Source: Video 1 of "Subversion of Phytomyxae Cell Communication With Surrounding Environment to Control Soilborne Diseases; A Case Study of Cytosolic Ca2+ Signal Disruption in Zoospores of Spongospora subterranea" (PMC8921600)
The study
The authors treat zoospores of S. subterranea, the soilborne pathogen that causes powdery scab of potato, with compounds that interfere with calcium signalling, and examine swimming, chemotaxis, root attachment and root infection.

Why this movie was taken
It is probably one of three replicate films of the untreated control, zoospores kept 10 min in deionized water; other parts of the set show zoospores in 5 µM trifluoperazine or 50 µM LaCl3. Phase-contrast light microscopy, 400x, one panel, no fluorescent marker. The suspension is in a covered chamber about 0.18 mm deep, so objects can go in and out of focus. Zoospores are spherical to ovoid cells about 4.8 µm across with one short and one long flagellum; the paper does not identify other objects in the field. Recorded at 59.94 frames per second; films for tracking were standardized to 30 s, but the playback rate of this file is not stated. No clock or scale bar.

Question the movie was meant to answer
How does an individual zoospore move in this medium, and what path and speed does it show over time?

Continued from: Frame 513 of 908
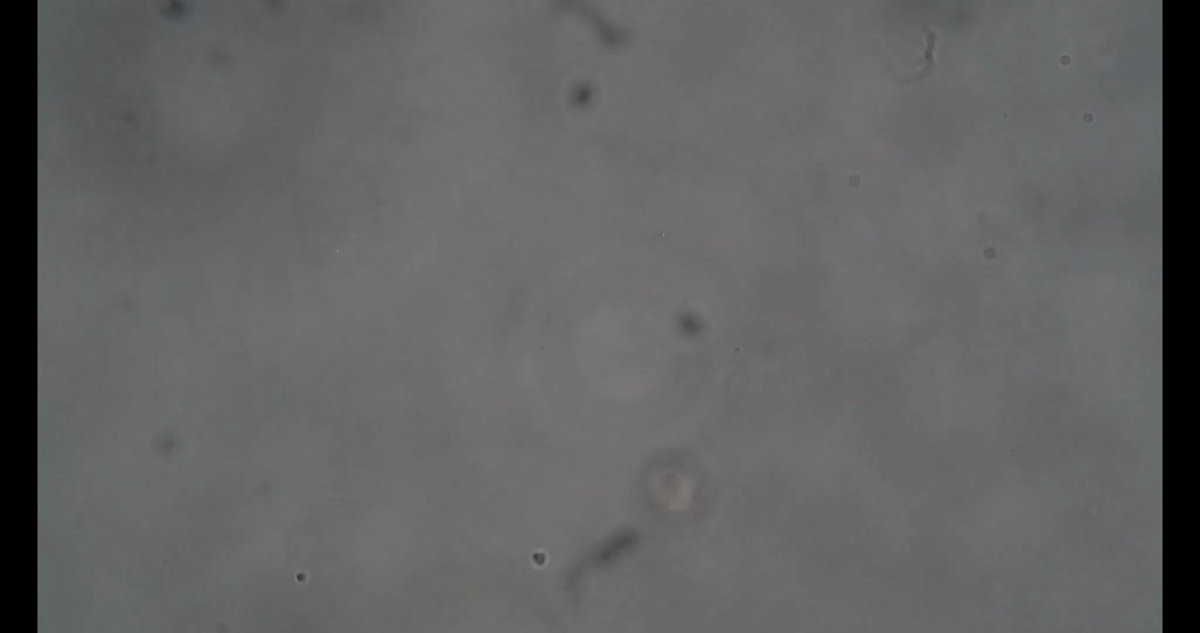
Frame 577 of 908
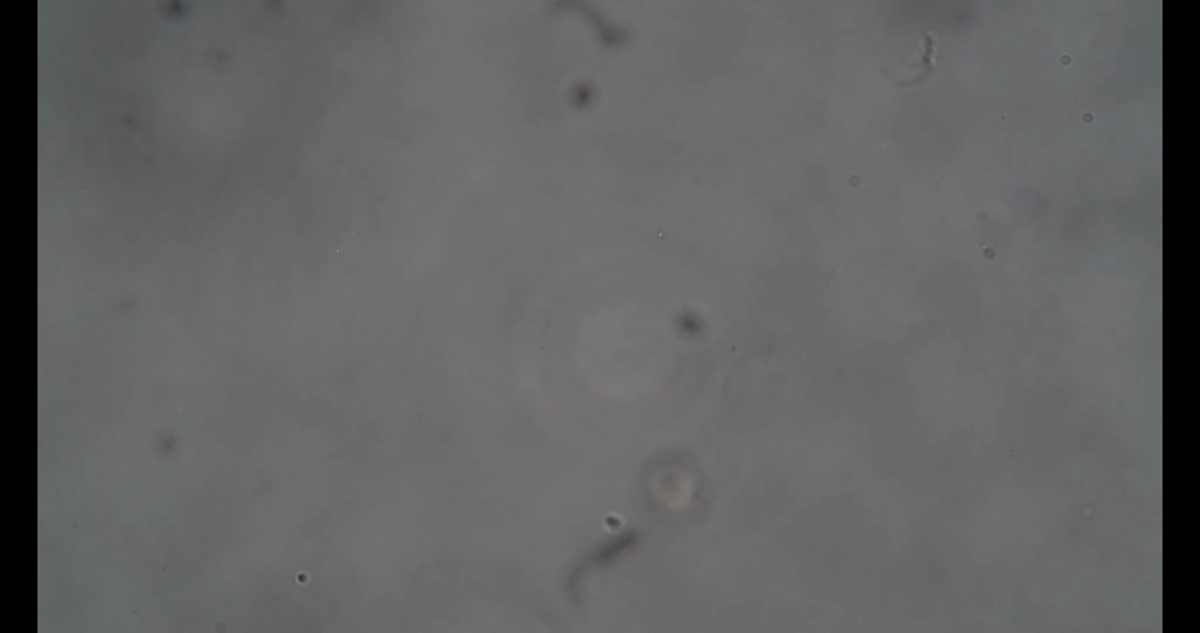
The zoospore keeps circling the same patch, completing about 1.4 clockwise turns at an average of roughly 45 frames per turn. The lasting turning bias again points to a sustained asymmetric flagellar beat. Its orbit is about six and a half cell diameters across and takes it above, then past the far side of, the elongated body, without capture or deflection.

Progress is less even than I described. Just after rounding the bottom of the circle the cell covers only about half a diameter in four frames, then resumes its usual pace. A brief weakening of thrust, motion in depth hidden in projection, or uneven frame timing could each explain so short a lag. Early in the interval the zoospore and the darker round body also jiggle by up to about half a diameter, partly in step, so a passing disturbance of the water or chamber is likely there.

The cell is now dark with a bright rim on the flank away from the haloed body and paler where it passes the elongated body on the opposite, lower flank. This is what a tilted orbit would show once it has moved through the focal plane: the two flanks still differ in the same sense, but both now lie on its dark side. The orbit's sideways migration has nearly paused, so the circling remains self-driven and local.

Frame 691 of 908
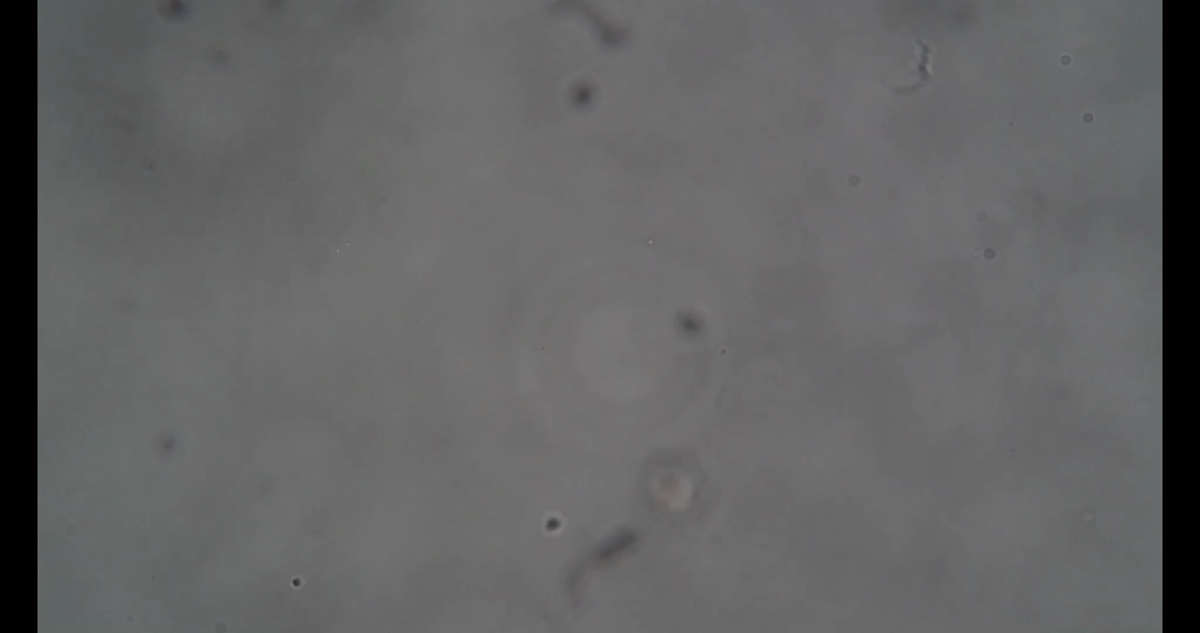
The zoospore keeps its turning bias and stays local, swimming about two and three-quarter more clockwise turns at one per 40 to 42 frames. Its pace is the quickest so far, slightly above its earlier average, and no slow stretch interrupts these turns, which makes fatigue an unlikely cause of the lags seen before. The cell ends about four diameters from where it began, but only because it is at a different phase of a ring about six and a half diameters across whose centre hardly moves.

The zoospore stays dark with a bright rim through most of each turn and pales once per turn, as it passes the elongated body on the side toward the haloed one. That regular alternation fits a tilted orbit now lying on one side of the focal plane, and it shows the cell neither captured nor visibly encysting.

The darker round body creeps less than half a cell diameter, so weak local flow is plausible. The motionless discs may be settled on glass or lie outside the suspension, making them poorer flow controls than I assumed. Such creep could shift the orbit slightly but cannot produce its turns.

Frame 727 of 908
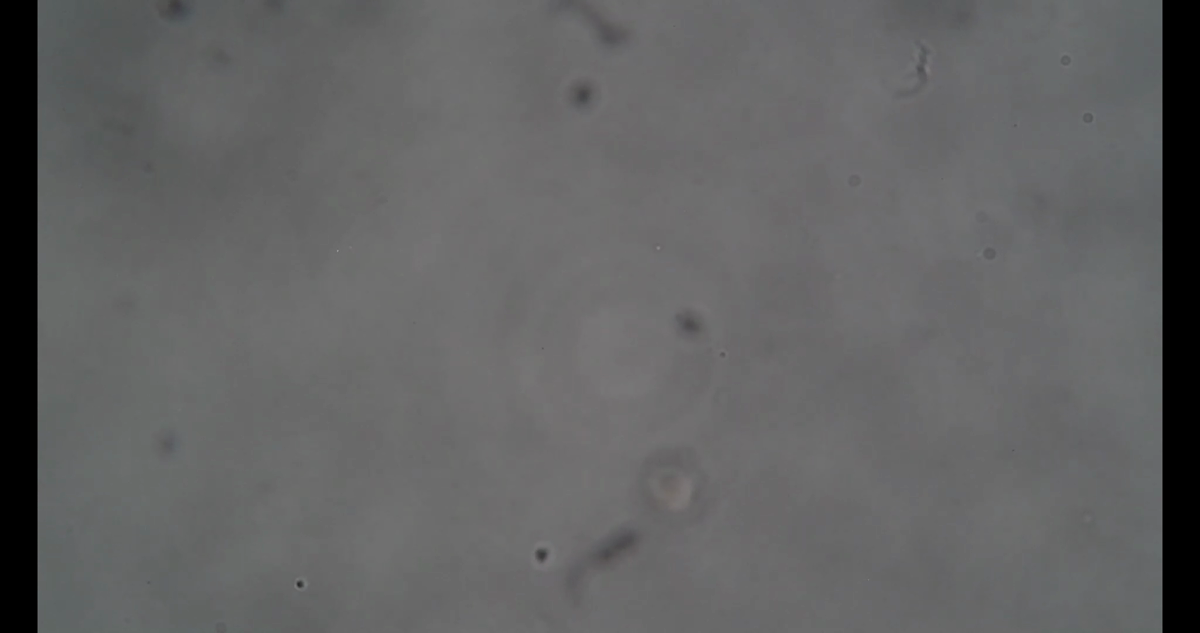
The zoospore swims nearly one whole clockwise turn at an even pace. It arcs over the elongated body, crosses its thick part in projection, rounds the bottom and climbs the flank away from the haloed body. It covers about seven-eighths of a turn in 36 frames, or one turn per roughly 41 frames.

Over several frames at a time, its arcs vary little, so thrust and turning bias look steady. No slowing recurs after the bottom, so the earlier lag was probably not a built-in feature of every orbit, though its cause remains open.

The cell turns pale as it crosses and leaves the elongated body on the side toward the haloed one, and dark again as it climbs the other flank, as on the previous turns. A tilt of the orbit explains this without rolling, though rolling could add to it. Crossing the elongated body neither slows the cell nor moves the body. The darker round body creeps less than a diameter, again suggesting weak local flow.

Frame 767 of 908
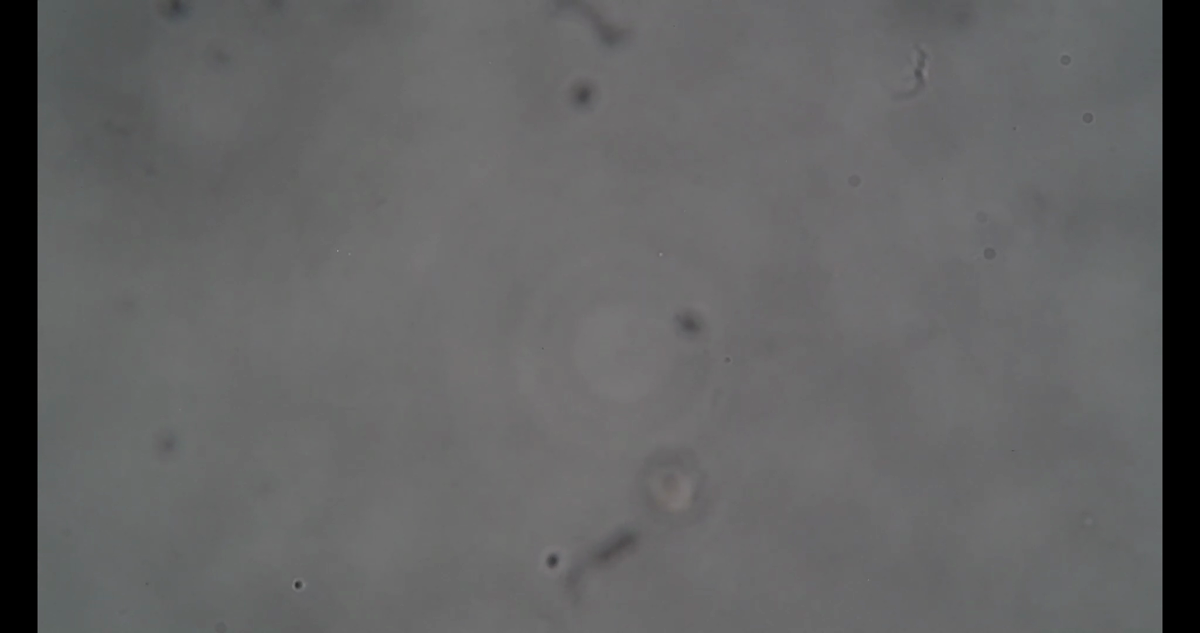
The zoospore swims one nearly complete clockwise turn with its turning bias intact, covering about 0.97 of a turn in 40 frames, or one per roughly 41. It rises, arcs over the elongated body, crosses its thick part in projection without being held, rounds the bottom and climbs back. Steps stay near three diameters until the last, which is perhaps a fifth shorter. This falls where I noted the earlier lag, but is too small to separate from uneven frame timing or hidden motion in depth.

The cell is dark with a bright rim on the flank away from the haloed body, turns pale and angular over the elongated body, then darkens again as it climbs, as on the previous turn. Depth change is therefore probably in step with the orbit, as in a tilted circle. Before the cell passed through the focal plane the faint phase lay on the opposite flank, as that tilt predicts.

The orbit's centre shifts only about a third of a diameter, too little to separate from the weak flow suspected before, and the darker round body barely moves.

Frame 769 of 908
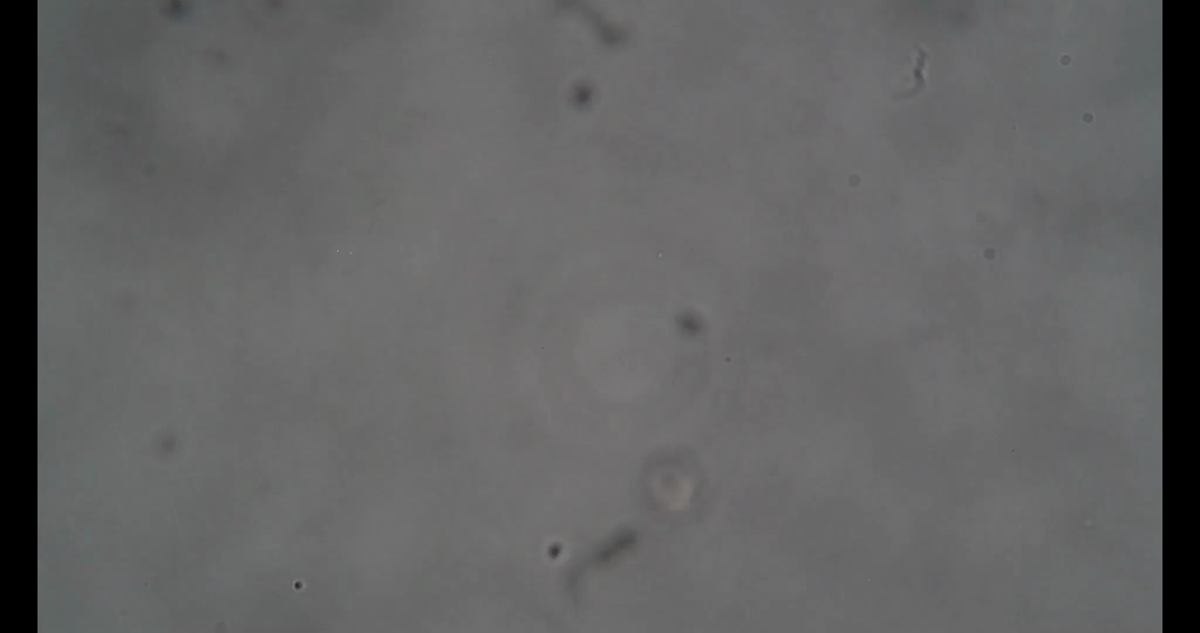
The zoospore keeps swimming up the flank of its orbit facing away from the haloed body, so its flagella are still delivering thrust just after the bottom of the circle, where I noted a lag on an earlier turn. It rises about three-quarters of a cell diameter in two frames, close to the 0.9 expected. The small shortfall is well within what the file's uneven picture refresh produces at steady speed, so it shows neither a stall nor a repeat of the lag.

The cell stays dark, turning from round to slightly angular with a brighter side, possibly by rolling as it climbs, though the flagella remain unresolved. The darker round body and the faint discs stay in place, and the tiny specks barely shift, so flow contributes no measurable part of this step. The discs again show no sign of swimming, and their slight softening is shared across the field.

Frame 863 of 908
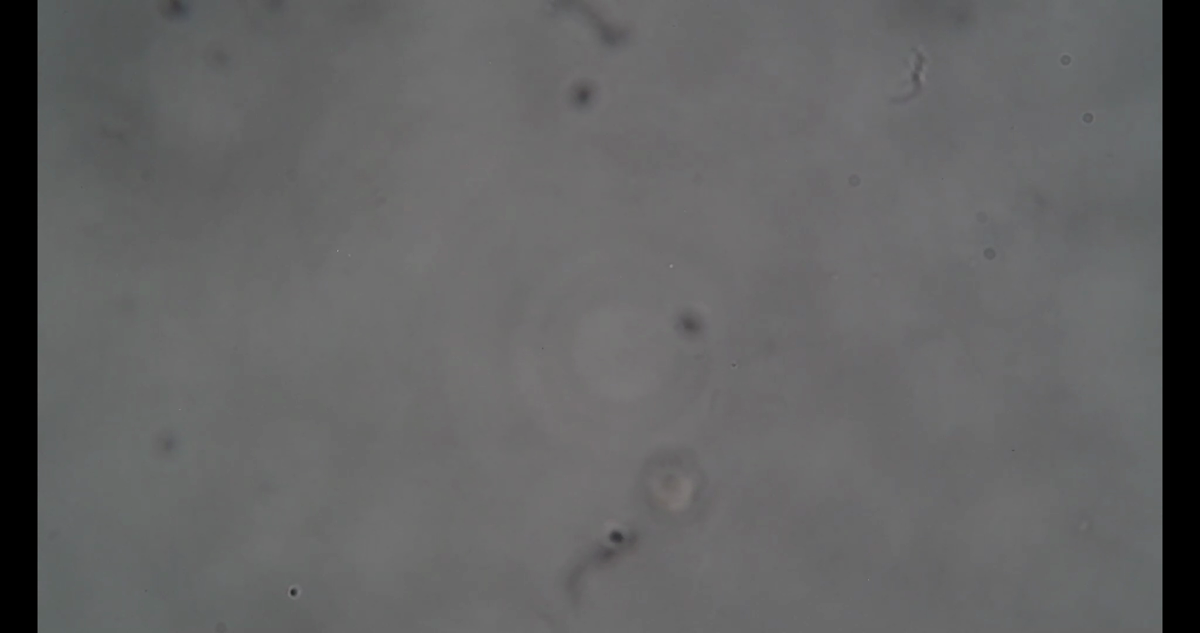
The zoospore is still circling clockwise with its turning bias intact, completing about 2.3 turns at an average of 41 frames each. The ring is somewhat smaller, about five and a half diameters across, and over the last turn its centre moves about one diameter, further beneath the elongated body. Its flagella show no lasting loss of output, and the cell passes the elongated body repeatedly without being held.

Progress within the turns is uneven. Along the bottom of the second turn the cell covers only about two and a half diameters in twelve frames, less than half its usual pace, then resumes its ordinary pace and sweeps nearly half a turn of the smaller ring in the next 16. The slow stretch is not repaid by a fast one and the cell's image changes during it, so uneven frame timing cannot explain it. It darkens steadily as it slows, so it is probably moving partly in depth, away from the focal plane; a brief drop in thrust remains possible.

The cell is dark where it crosses the upper edge of the elongated body now and pale each time it passes below and beside that body, the same side as on earlier turns, so depth change still keeps step with the orbit. The darker round body creeps less than half a diameter.

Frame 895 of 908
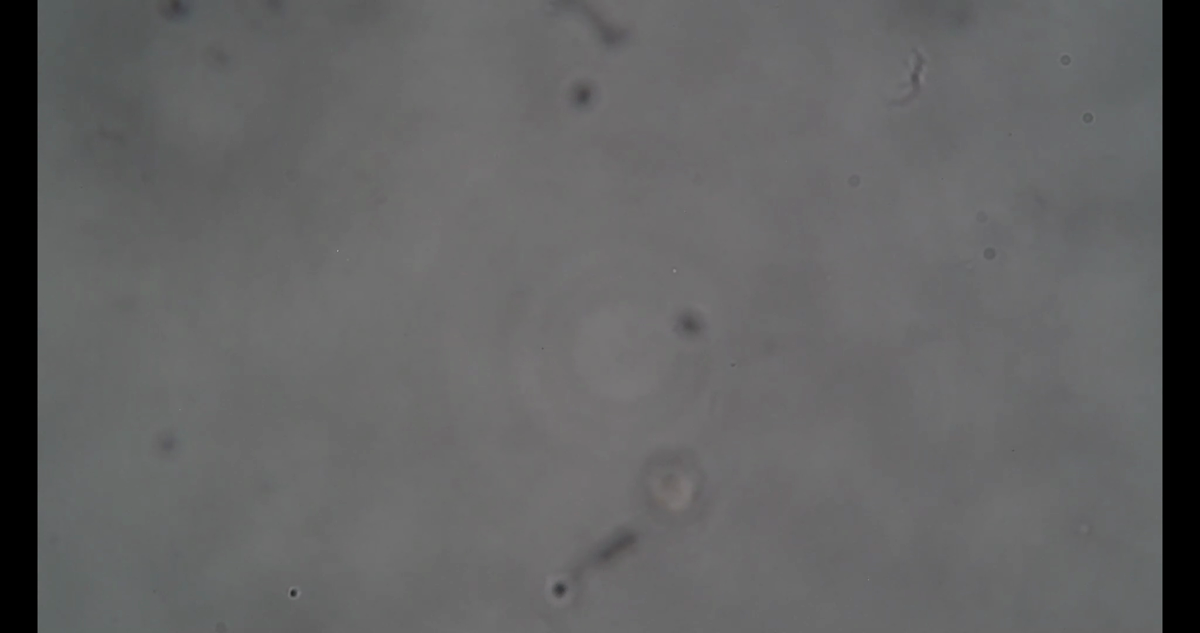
The zoospore keeps its clockwise turning bias but loses pace as it rounds the bottom of its orbit. It crosses the thick part of the elongated body without being held, then sweeps down and around its tail at about two diameters per five frames. Over the last dozen frames it covers only about three diameters, roughly half that pace. It completes about 0.6 of a turn in 32 frames, where about three-quarters was expected.

The file repeats one picture at the very end, with the cell exactly still, so part of the lag is a recording fault. The slowing before it is real: the cell's image keeps changing while it covers under three diameters in ten frames. This falls near the bottom, where lags appeared on some earlier turns and not on others. The cell is pale before the bottom and dark with a bright rim as it slows, so hidden motion in depth is plausible; a brief drop in flagellar thrust remains possible. The cell is still climbing before the repeated picture, so it has not visibly attached, and the darker round body barely moves.

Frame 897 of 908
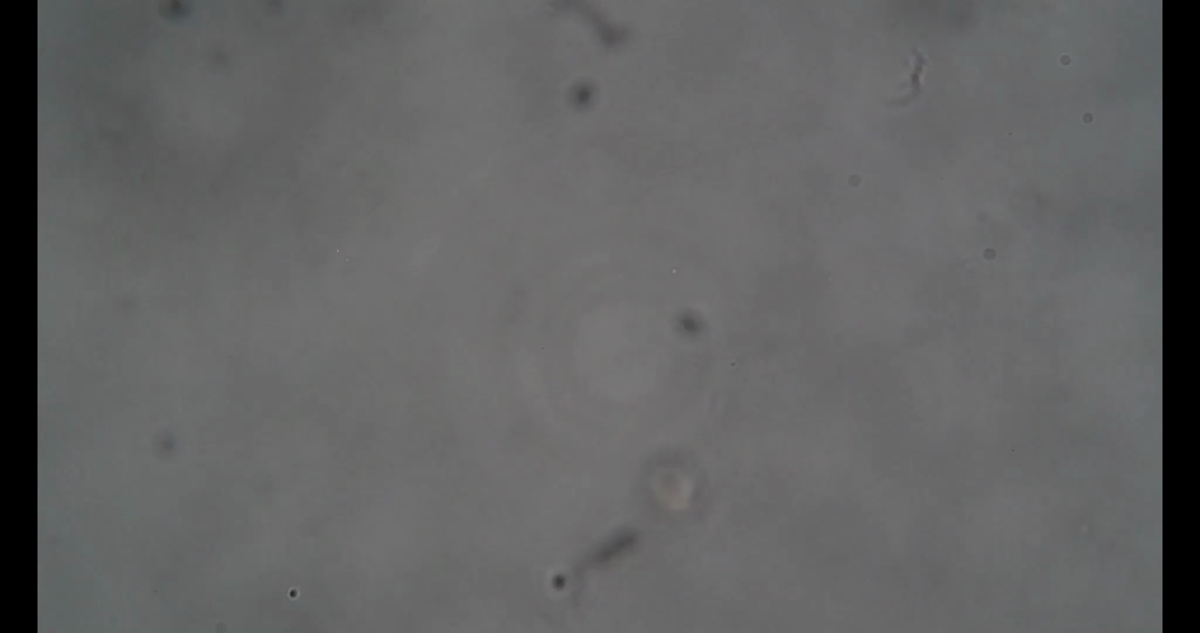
The zoospore is still swimming up the flank of its orbit facing away from the haloed body. It rises about 0.6 of a cell diameter in two frames, where steady circling should give about 0.9. Steps this short occur throughout the film at ordinary speed because the file refreshes its picture unevenly, so this one cannot show whether the slowing of the previous note continues or has ended. The heading still fits the clockwise circle, and renewed movement shows that the preceding standstill was not attachment.

The cell stays compact and dark while its bright lower rim fades, so it may be rolling slightly, but its contrast is otherwise steady and no large change of depth shows. It is clear of the elongated body's tail, which also argues against capture.

The darker round body and the discs stay in place. One disc nearly vanishes, but others soften with it, so this is not evidence of lysis.

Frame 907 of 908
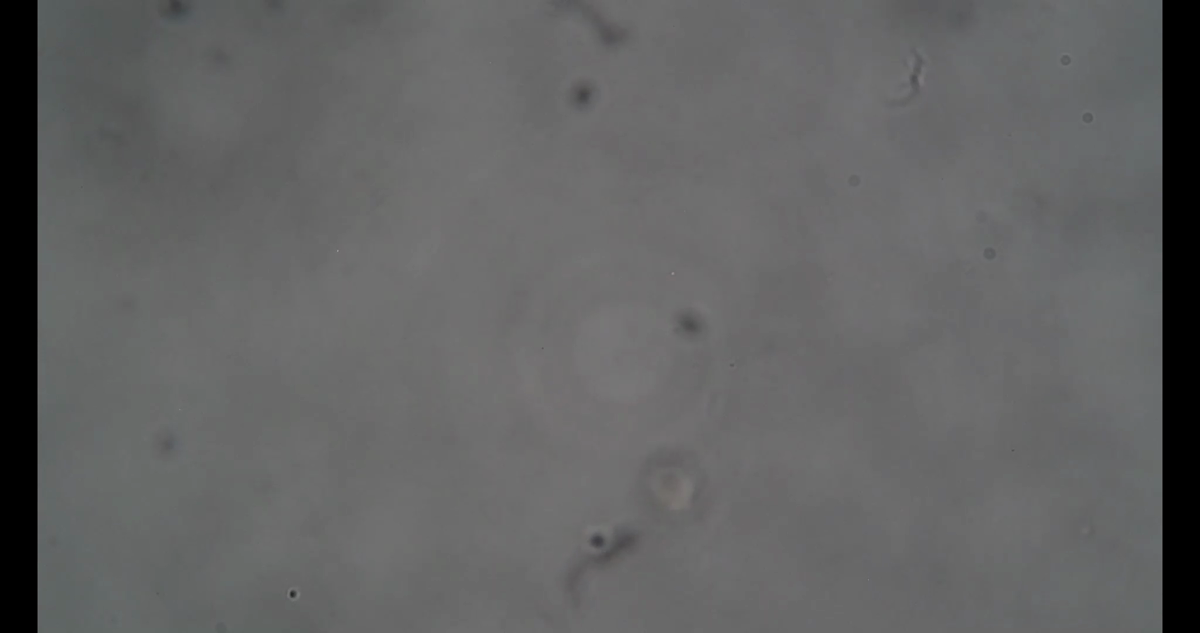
The zoospore is still swimming at full pace, rounding clockwise from the climbing flank onto the upper arc beside the elongated body's thick part. It covers about four and a half diameters in ten frames, the distance expected, so its flagellar thrust and turning bias last to the film's end.

Its progress is uneven: well under half a diameter in the first two frames, about a full diameter in the next one, then the usual pace. Uneven frame timing probably explains that step and the repeated picture just before, but not the whole slow stretch at the bottom of this turn, which is not repaid here. Thrust or motion in depth therefore varied briefly and then recovered.

The cell stays compact, dark and bright-rimmed, the reverse of its bright-cored look at the start of the film, with no sign of encystment or attachment. It has made about 21 clockwise turns, while its ring moved some seven diameters sideways and passed through the focal plane. This is vigorous swimming that explores little water: a tight helix or slowly wandering circle, probably driven by a persistently asymmetric flagellar beat.

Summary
A *Spongospora* zoospore swims by beating two unequal flagella on stored energy. Viscosity dominates at this size, so its path reports flagellar output almost directly. One cell swims throughout; its flagella are never resolved. It makes about 21 turns, clockwise in this view from start to finish, at 39–47 frames each, on a ring some five and a half to six and a half cell diameters across, probably driven by a persistently asymmetric beat. The main change comes at frames 390–525. The ring moves about four diameters in roughly three turns, and the cell's core reverses from bright with a dark rim to dark with a bright rim and stays so, while fixed bodies keep their focus. The cell has therefore passed through the focal plane. Before and after, one flank of the ring is always darker than the other, as expected of a tilted orbit. The cell passes the elongated body repeatedly without visible capture, and shows no encystment by frame 907. Pace falls to about half or a little more at the bottom of some turns (frames 21–37, 413–425, 833–845, 883–893), then recovers. The darker round body creeps steadily by under four diameters over the film, so weak flow adds some drift, but it moves less than one diameter during the main shift.

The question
Partly answered. The path is clear: sustained, near-closed clockwise circling that also advances in depth and yields only about seven diameters of sideways shift of the ring. Absolute speed is not secure. Taking 4.8 µm as the cell diameter, orbital speed averages about 130 µm/s at 59.94 frames/s, or about 65 µm/s if the file spans 30 s. The lower value is favoured, giving about 1.4 s per turn: the picture changes about eight times per ten frames, as 24-frame footage does on a 30-frame timeline, and about 900 frames would then last 30 s. This does not prove it. The same uneven refresh makes two-frame speeds meaningless, and motion in depth is hidden, so true speed may be higher. Only one swimmer is followed, and treatment labels are missing, so the film cannot show what is typical of untreated zoospores or whether calcium controls turning.

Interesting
1. The turning bias lasts about 21 turns. It could be intrinsic to the unequal flagella, or imposed by drag near glass. In sea urchin sperm, an asymmetric beat gives circles and added twist gives helices, and sperm also circle near glass (PMC4557273). The tilt and the depth change here favour an intrinsic bias, with moderate confidence. A zoospore in another film of the set (Video_3) circles about as often but anticlockwise in view, which could mean opposite axis directions or opposite surfaces. High-speed imaging of flagella at known heights, comparing handedness at upper and lower surfaces, would separate these.

2. The orbit stays near one place for about nine turns, shifts sideways and in depth within about three, then settles again. Flow cannot explain most of the shift, and the direction in depth is unknown. A change in beat asymmetry or twist, or release from a surface, could do it; confidence is low. Three-dimensional tracking with flagellar imaging would decide.

3. The cell slows at the bottom of some turns but not others (absent in 577–727). A repeated picture (893–895) adds to one lag, but the rest are too long for the file's timing. Motion in depth is likely where contrast changes as the cell slows (413–425, 833–845); brief changes of thrust remain possible. Timestamped holographic tracking would test this.

